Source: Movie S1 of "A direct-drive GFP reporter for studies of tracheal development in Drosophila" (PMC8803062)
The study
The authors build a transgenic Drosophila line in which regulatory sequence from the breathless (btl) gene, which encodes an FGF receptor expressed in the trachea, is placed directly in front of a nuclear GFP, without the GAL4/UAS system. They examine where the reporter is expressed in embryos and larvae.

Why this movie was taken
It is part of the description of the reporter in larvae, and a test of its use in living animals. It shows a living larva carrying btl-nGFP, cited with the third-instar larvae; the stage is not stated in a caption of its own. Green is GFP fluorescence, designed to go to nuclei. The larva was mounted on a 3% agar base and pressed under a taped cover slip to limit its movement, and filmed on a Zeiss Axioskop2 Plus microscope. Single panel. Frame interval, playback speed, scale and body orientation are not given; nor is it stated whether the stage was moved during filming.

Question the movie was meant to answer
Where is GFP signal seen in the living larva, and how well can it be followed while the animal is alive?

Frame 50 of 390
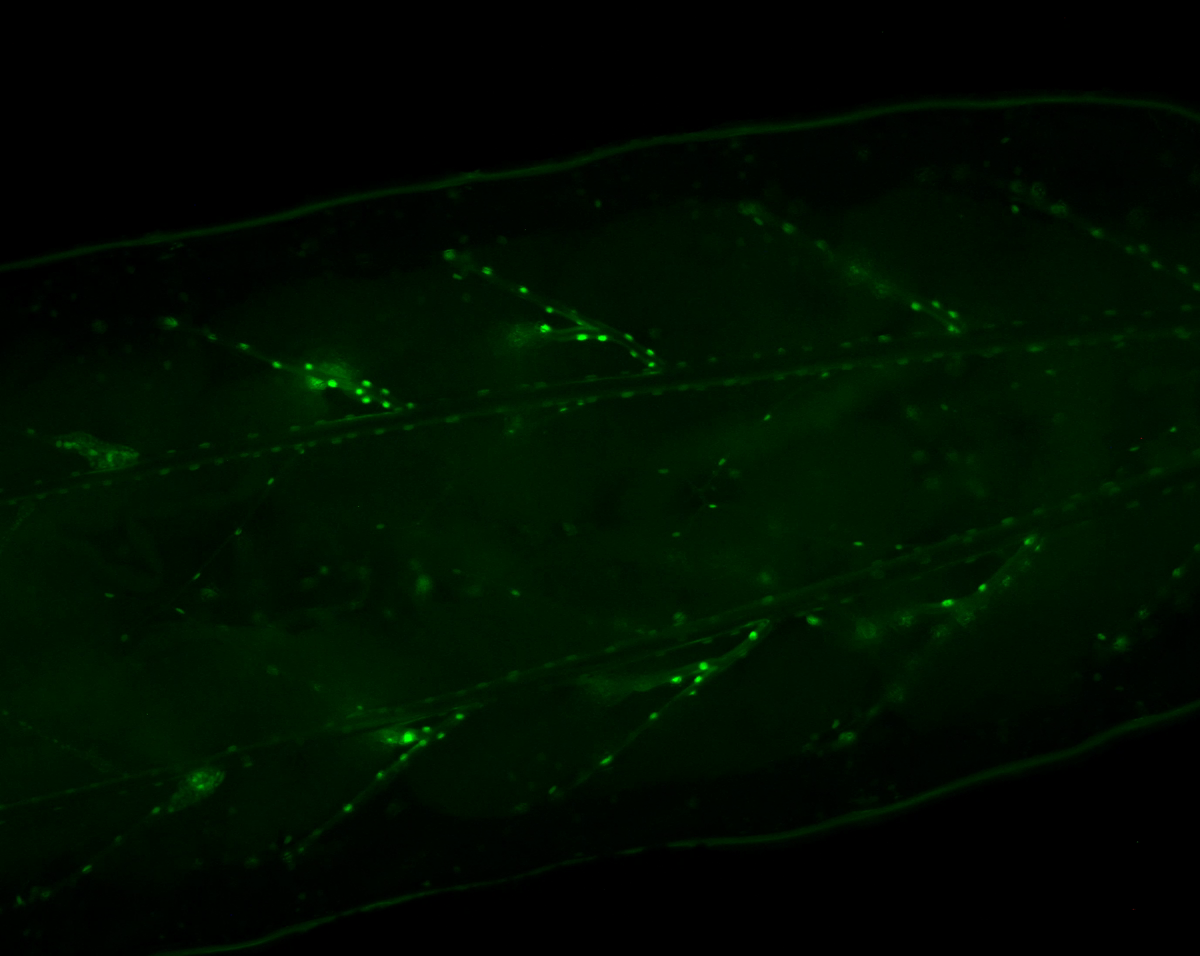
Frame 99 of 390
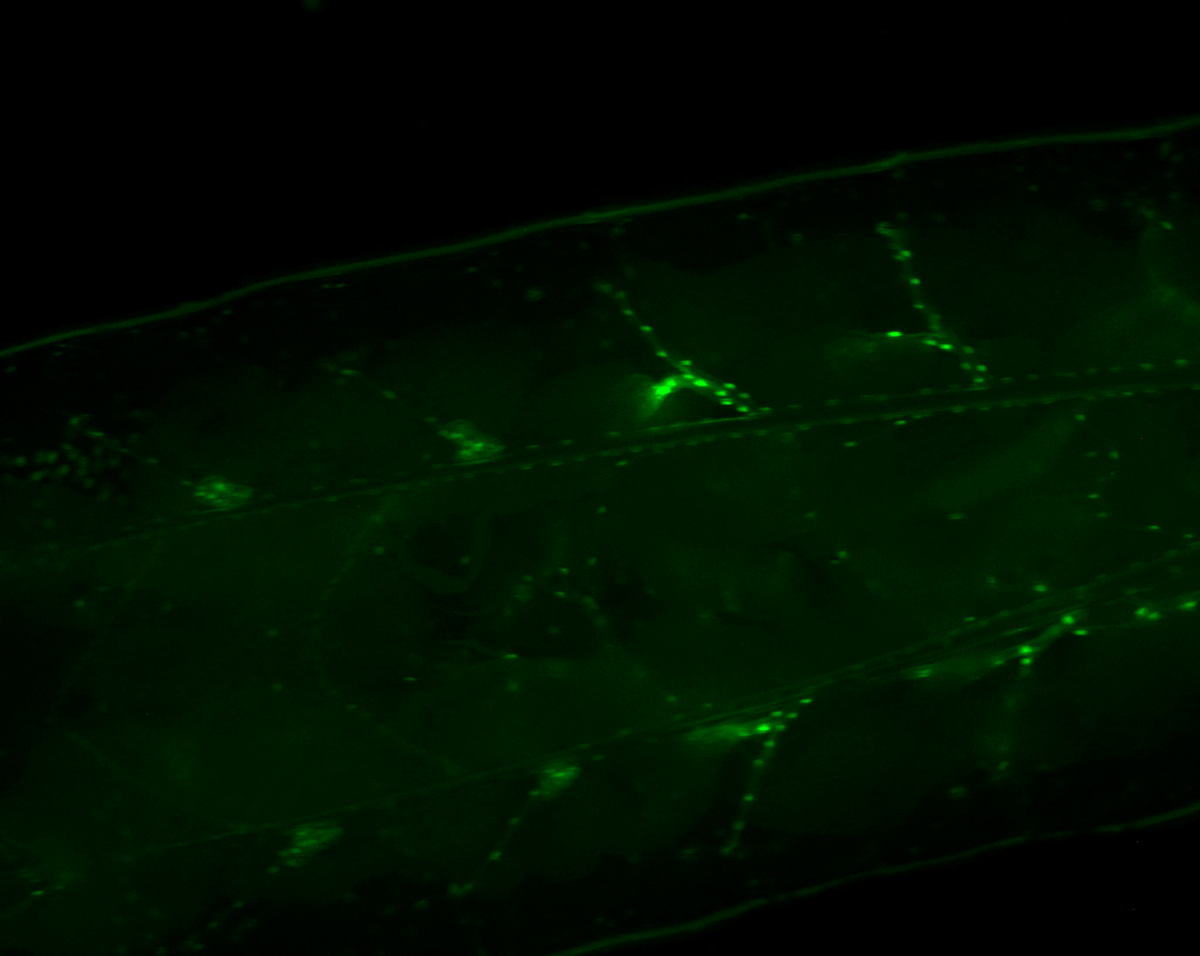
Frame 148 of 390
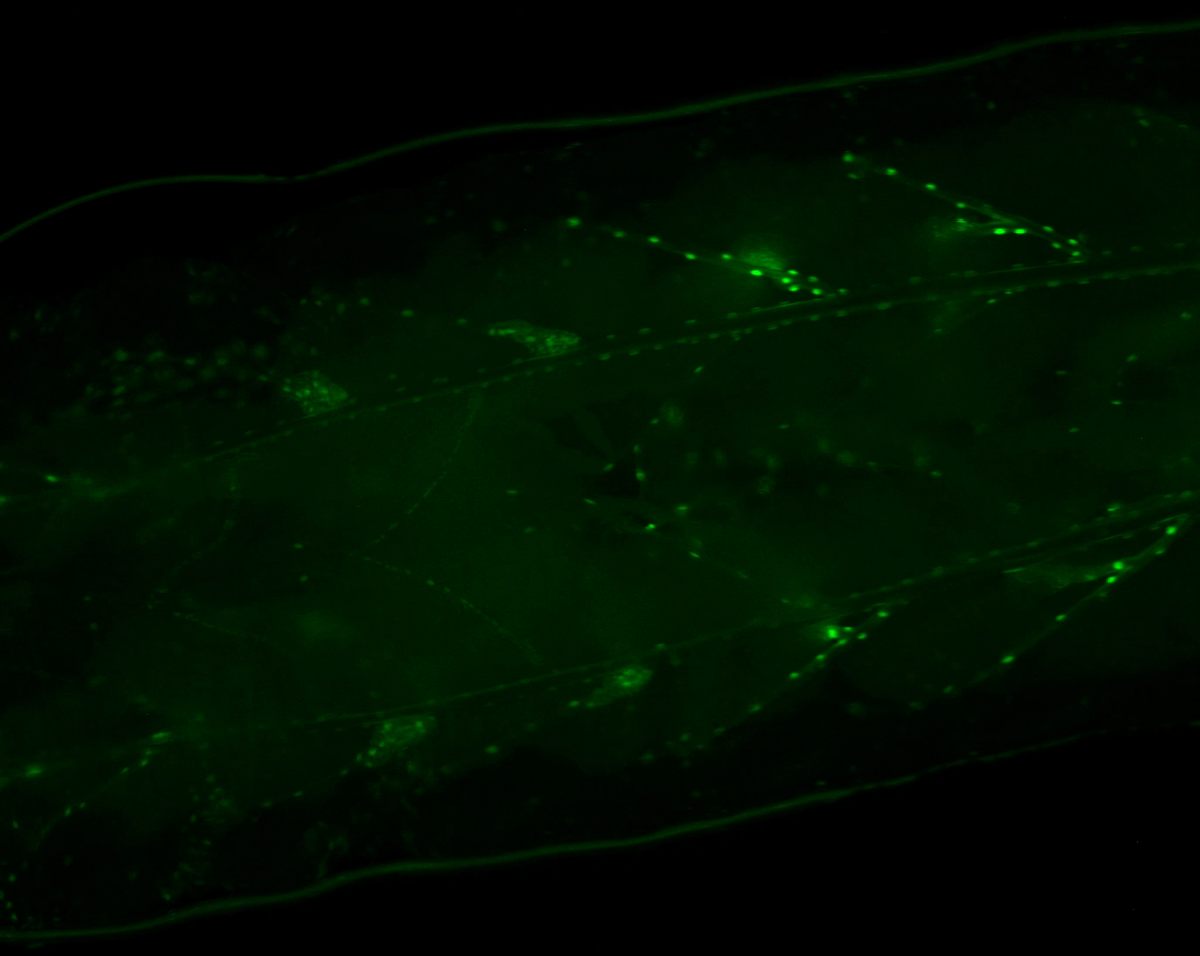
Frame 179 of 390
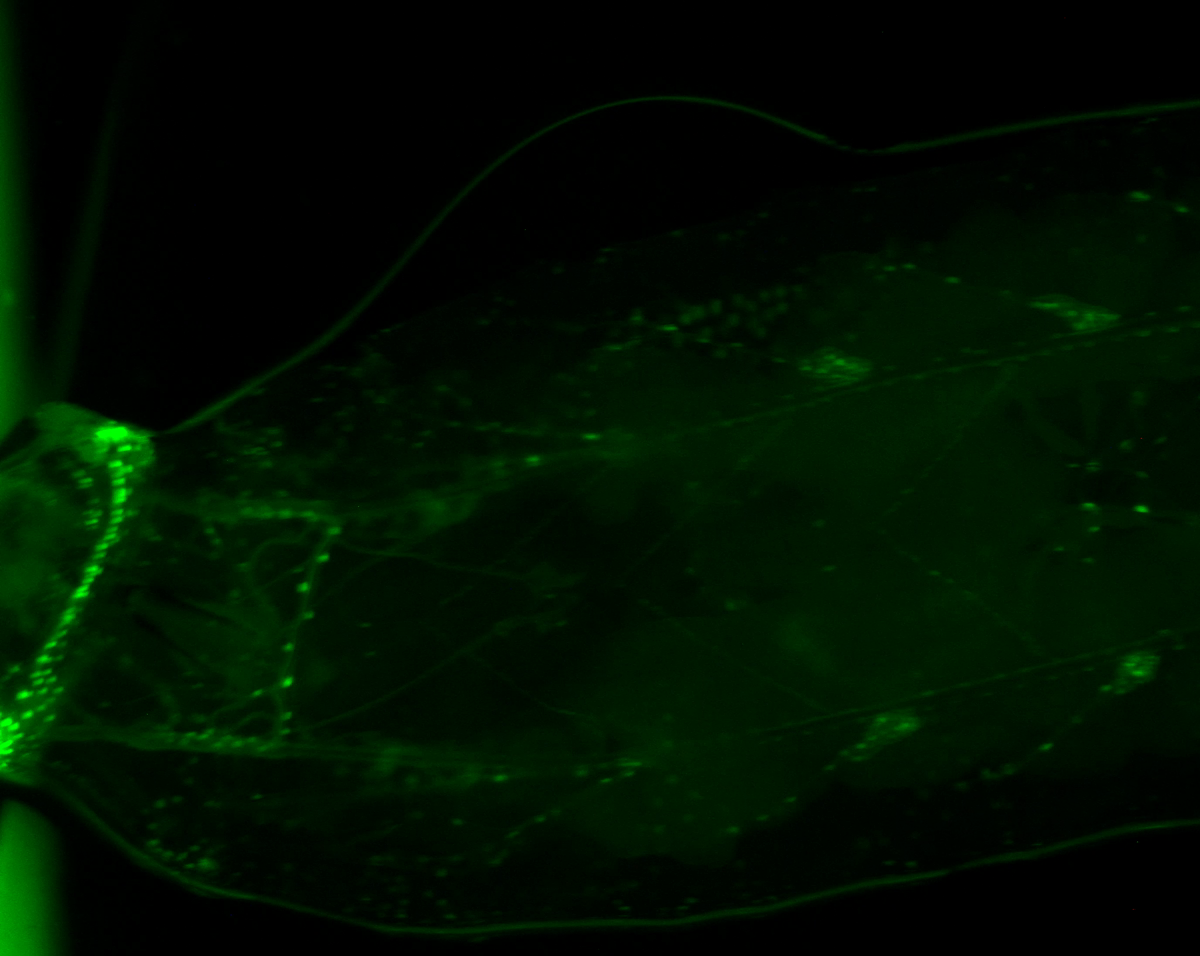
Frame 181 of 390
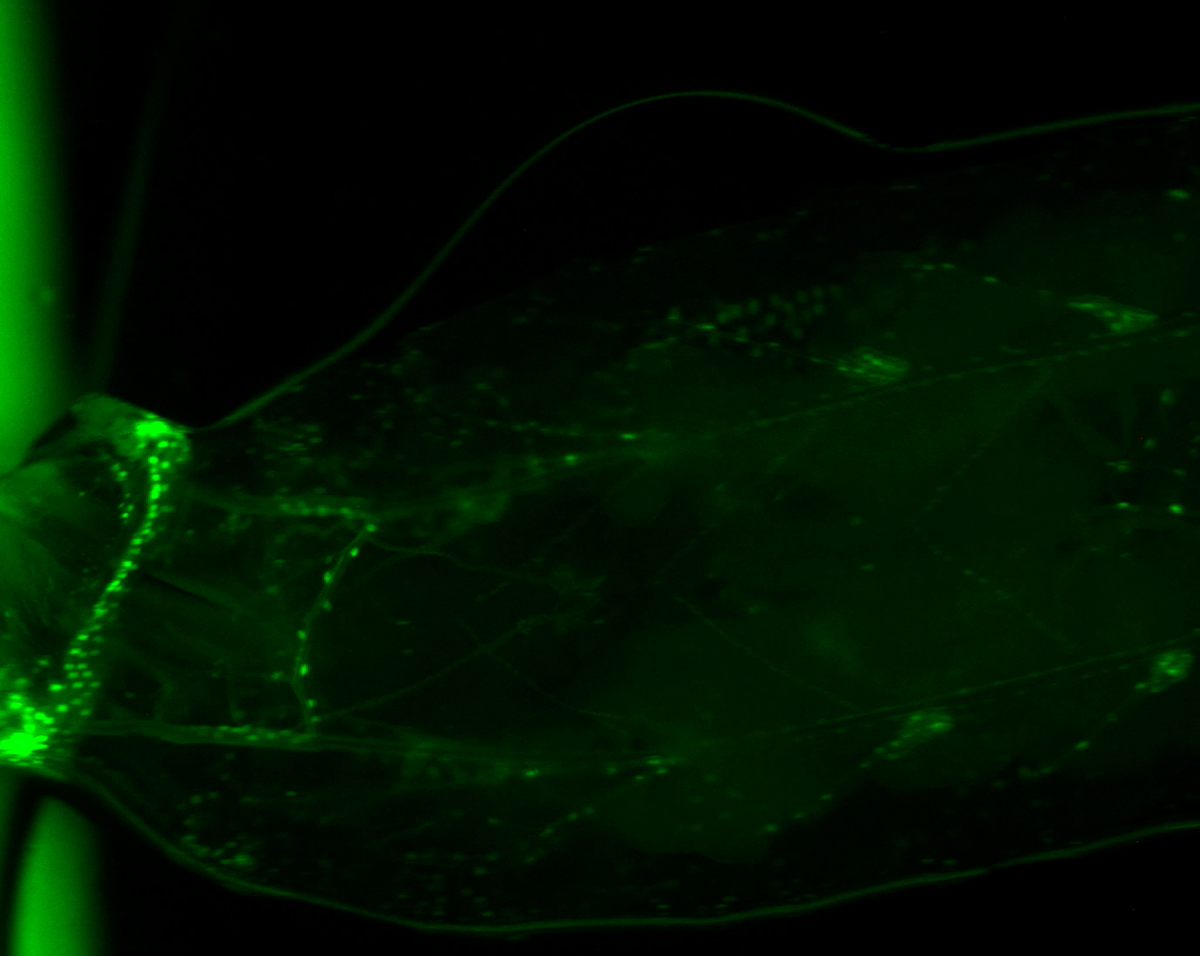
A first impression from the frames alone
Trunks slide headward inside the body before the body-wall wave, then the body wall catches up. Seen: in two cycles (about 42-90 and 302-345) trunks and branch bases move headward while the branch far ends stay behind, so the branches go from oblique to upright. In each case the far ends later swing headward in sequence (about 116-148 and 354-380). In the second cycle the tail contracts during the slide and its re-extension partly undoes it. Established: crawling larvae have a pistoning phase linked to tail contraction. Inference: the trunks ride with the gut, so the angle of each lateral branch is a built-in gauge of the offset between internal organs and body wall in every segment.

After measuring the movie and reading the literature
Air tubes slide forward before the skin follows
In one fly larva pressed under glass, the two main air tubes slid toward the head while most of the mid-body wall stayed put or slipped back, and the wall then caught up segment by segment from tail to head.

Tests missing first: one pressed animal, one movie, no muscle or gut marker, no scale. The cause of the motion is untested.

A crawling maggot can move its insides and its skin at different times. Here branch bases sit on the internal dorsal trunks and branch far ends lie near the lateral body wall. I tracked both ends of six posterior branches.

In the second cycle (frames 300-340) all six bases slid headward by 108-221 px. Four of six far ends moved 26 px or less; the hindmost two moved about 135 px. Base-to-tip offset fell in 6 of 6 branches by 76-152 px, so oblique branches became upright. The tail then re-extended and the bases partly recoiled. Far ends swung headward afterward, hinder ones first. In the first cycle 6 of 6 bases went headward while 6 of 6 far ends slipped tailward. Opposite motion in the same frames cannot come from a shifted stage. A third catch-up, in frames 1-30, was missed by the first reader. Across three catch-ups the hinder branch recovered before its front neighbour in 9 of 10 comparisons, with one tie. The observation is confirmed, with the correction that the wall can slip backward.

The interpretation holds in part. Pistoning linked to tail contraction fits the one slide with the tail in view: displacement is graded from the tail and recoils with it. But the driver is open. Front trunk points reached half displacement before the tail cuticle (frames 315-317 against 321), and U1b followed tail velocity poorly (0.56-0.64), whereas U3b and L3b followed it well (0.90-0.92). This favours fluid or visceral drive as much as a push from the tail.

The claim that trunks ride with the gut is too simple. An autofluorescent loop, which I take to be gut, kept pace with the trunk until about frame 312, then overtook it, peaking at 166-208 px where nearby trunk moved 98-146 px. By frame 385 its net shift was smaller than the trunk's. Branch angle therefore gauges trunk-wall offset only, and poorly in the hindmost pair.

The glass probably lets the wall slip and may enlarge the effect; only unpressed larvae can tell.

The source paper's text and Figure 3 say nothing about movement. Visceral pistoning in this larva is already known, as PMC6636753 states; its original source could not be opened. What is left as possibly new is a per-segment tracheal readout of trunk-wall slip, and unequal slip of trunk and gut in one slide. That is a modest new case of a known kind.

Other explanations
1) Stage motion, roll or yaw. Against: in frames 42-66, 6 of 6 bases and 6 of 6 far ends move in opposite axial directions; both sides agree. 2% as the cause. A small roll may add the 20-40 px changes in y.

2) Effect of the glass: poor grip lets the wall slip back and enlarges the offset. For: wall slip of up to about 64 px in the first cycle and about 10-15 px in the second. Against: points end the second cycle roughly 80-120 px headward, so the stroke works. 50% that it affects size, 10% that it is the whole cause. Untested: needs an unpressed larva.

3) Trunks carried by the gut. For: same direction; similar displacement up to frame 312 (gut -38 to -48, U1b -43, T490 -46). Against: the two part from about frame 320. 30% as main driver.

4) Trunks pushed or pulled from the tail end. 40%; evidence for and against given above. The remaining 30% is fluid pressure or a mixture.

5) Focus change altering apparent angle or length. Against: nuclei stay sharp at most bases; some far ends (U2t, L2t) blur. Under 5% for the slide, but projected trunk shortening could partly be tilt out of the plane.

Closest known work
Nearest opened: PMC6636753 (Loveless 2019; passages read). It cites 'visceral pistoning' in the real Drosophila larva, with head and tail coupled through coelomic fluid. Same: internal coupling during peristalsis. Left as new here: a per-segment trunk-to-wall offset from tracheal branches; no tracheal measurement in the passages read.

PMC10409504 (2023; passages): the centre of mass moves mainly in the pistoning phase, during head extension and tail contraction. Same timing.
PMC9199175 (Sun 2022; passages): piston phase then wave phase, head and tail coupled.
PMC6624193, PMC11265794, PMC10499525, PMC10075400, PMC12015574, PMC4938655: searched by keyword; no match for trunks sliding.

Not opened: PMC3711835 (Heckscher 2012), the source cited for pistoning, is not in the open collection, so I cannot say whether it already measured gut or trachea. Simon 2010 on caterpillars is a lead from memory; searches did not find it.

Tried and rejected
Measurements against my reading: gut does not lead the trunk at first (equal to frame 312), and its net shift over 300-385 is smaller (+4 to -60 px, against about -72 to -76 px for U1b and T490), so 'gut slides farther' holds only for the peak excursion. Front trunk points move before the tail cuticle; U1b correlates poorly with the tail. The wall spot bwc moved headward in the first slide.

Rejected: nuclei between the trunks as gut markers (they moved -4 to about -235 px and mix wall and visceral branches; one named 'gut' moved -42). Off-animal specks as proof of a still stage (may be camera-fixed). Absolute displacements from about frame 75 until the stage settles near 264. A firm order of trunk before tail (spiracles out of view).

